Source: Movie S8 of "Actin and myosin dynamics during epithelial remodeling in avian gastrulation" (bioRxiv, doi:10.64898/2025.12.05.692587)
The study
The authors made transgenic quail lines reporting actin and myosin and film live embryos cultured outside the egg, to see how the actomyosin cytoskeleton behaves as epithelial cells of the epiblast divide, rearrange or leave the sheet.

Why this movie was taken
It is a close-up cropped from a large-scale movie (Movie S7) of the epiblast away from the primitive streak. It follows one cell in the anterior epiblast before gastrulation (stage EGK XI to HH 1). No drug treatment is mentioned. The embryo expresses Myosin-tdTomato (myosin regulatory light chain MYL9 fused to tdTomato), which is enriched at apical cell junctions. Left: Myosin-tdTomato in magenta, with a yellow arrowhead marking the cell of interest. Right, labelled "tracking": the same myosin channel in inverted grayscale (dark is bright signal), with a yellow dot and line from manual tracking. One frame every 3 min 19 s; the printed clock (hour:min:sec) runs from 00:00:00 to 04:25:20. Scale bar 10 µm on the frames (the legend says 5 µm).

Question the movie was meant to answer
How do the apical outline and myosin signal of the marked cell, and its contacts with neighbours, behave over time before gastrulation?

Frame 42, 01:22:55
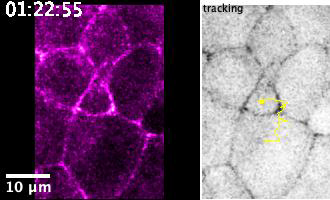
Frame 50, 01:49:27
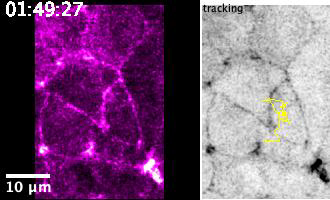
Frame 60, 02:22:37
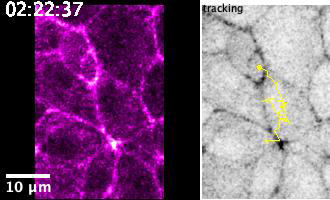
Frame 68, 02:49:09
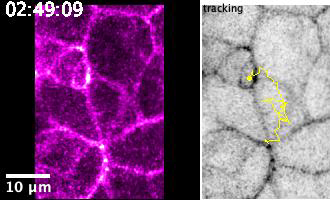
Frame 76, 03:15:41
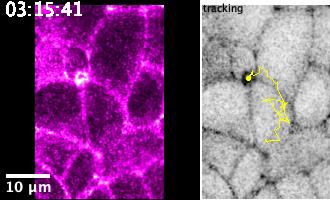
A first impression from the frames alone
The bar that cuts the wedge could be an unequal division or an identity switch, not shortening of an existing contact. Seen: at 01:49:27 the marked wedge is about 15 µm deep, with no strong border across it. By 01:59:24 a very bright, short MYL9 bar separates a narrow upper oval, which the track follows, from a darker cell filling the lower part. The bar then collapses to a vertex by 02:15:59, as a closing furrow or midbody site would. The notes prefer contraction of an existing contact because no rounding or ingressing ring was seen. Inference: if the wedge itself divided, the ingressing apex belongs to a small daughter born about 80 min before lasting closure, and the earlier fluctuations belong to its mother. If instead the lower border was briefly invisible, the apparent re-expansion at 01:49:27 is partly an identity error. Either reading would change the main story of reversible constriction.

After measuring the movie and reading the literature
Bright bar is probably an old cell border
In one tracked quail cell, the bright myosin bar beneath it is more likely its existing lower border, brightening and shortening while the cell below appears to divide, than a division of the tracked cell itself; one dim frame keeps this from being settled.

The question is whether the apex that later ingresses is a small daughter born at about 01:59, or whether the track changed cells there. There is one such cell and one event, and no nuclear label, membrane label or z-stack, so parentage cannot be tested directly.

The bright bar is real. From frame 51 to 57 the contact under the tracked oval gains about threefold in myosin signal and shortens from 7.5 to about 4 µm. It is present one frame after the undivided-looking wedge at frame 50.

The wedge base was probably not open before. A lower-border peak appears in 11 of 11 frames from 44 to 54, moving down as the wedge widens and back up as it narrows. The same test in cell interiors gave 0 of 228 hits. The weak link is frame 50 itself: only 67% of column choices pass there, against 93-100% in the other frames tested. A path-based score was no better than chance at frames 45 and 48-50, and weak at 47. The border must also move 17 px in one interval with little measured drift. I had argued that a new cleavage bar should leave a third line at frame 51. An injection test showed that such a faint line would be missed at 8 of 8 positions, so I withdraw that argument.

The darker cell has a likely ordinary source. The large cell beneath rounds up, bright spots flank it at frames 48-49, an inner left spot appears at frame 50, and one rosette remains at frames 51-52. Dark cells lie on both sides of it and at frame 52 resemble each other more than the wedge, although at frame 51 dark cell and wedge do not differ. Movie S1's single annotated division shows a similar sequence. A persistent outer spot leaves the furrow's left end uncertain. I put division of this neighbour as the dark cell's source at 0.65.

Overall, I favour a pre-existing contact that dims, brightens and shortens (0.75) over wedge division (0.13), an identity switch (0.07) or focus effects (0.05). That neighbour mitosis stretched the wedge, or that the contact contracted actively, is inference.

The source paper already reports that after divisions neighbouring junctions gain myosin and contract (Fig. 2C), but says nothing of the kind about this cell in the text or in Figures 3 and 5. What is left is a coincidence in one cell, of modest interest.

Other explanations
Unequal division of the wedge (0.13). For: decisive frame f50 has a faint border; a third line at f51 would have been missed; the old base could have merged with the rosette line. Against: a bright furrow pair is seen on the neighbour, and none was noticed on the wedge's right wall at f50 (the bright left vertex is an older junction; a check, by eye); wedge plus dark cell at f51 (103 µm²) exceeds the f50 wedge (74 µm²), hand-drawn; dark cell resembles the cell across the rosette at f52.
Identity switch (0.07). For: faint base at f47-50. Against: side walls followed frame to frame; base peaks in 11 of 11 frames.
Focus or display effect only (0.05). For: other borders also fade at f47-50. Against: the later bar is in both panels.
Separate question, origin of the dark cell if the wedge did not divide: another neighbour exposed by rearrangement or refocusing rather than a new daughter (about 0.2).

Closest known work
Nearest: the source paper, 10.64898/2025.12.05.692587 (opened): same junction brightening and contraction after division; not applied to the S8 cell.
PMC7511600 (opened, passages): chick review; mitotic cells round up apically, lose contact, and others intercalate between daughters. Does not cover early ingression in the passages read.
PMC10171865 (opened, passages): mouse streak cells constrict in ratchet-like pulses with asynchronous junction shrinkage; different species and stage.
PMC4029171 (opened, passages): chick ingressions begin before gastrulation; divisions in its model are symmetric.
PMC6224566 (abstract only): transformed zebrafish cells extrude with a pseudo-cytokinetic ring; different context.
Left as new: only a coincidence, in 1 cell, between a probable neighbour division and temporary widening of a slowly ingressing apex.

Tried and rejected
Line count at f51 as evidence against wedge division: withdrawn after injected lines were missed at 8 of 8 positions. Path ridge score: not discriminating at f45 and f47-50; its null paths could follow real borders. Landmark drift of 4-9 px upward f50-51, read by eye, was not supported by phase correlation (near 0). Area conservation: outlines too uncertain. Movie S7: too coarse for the faint border. A check failed on an import.

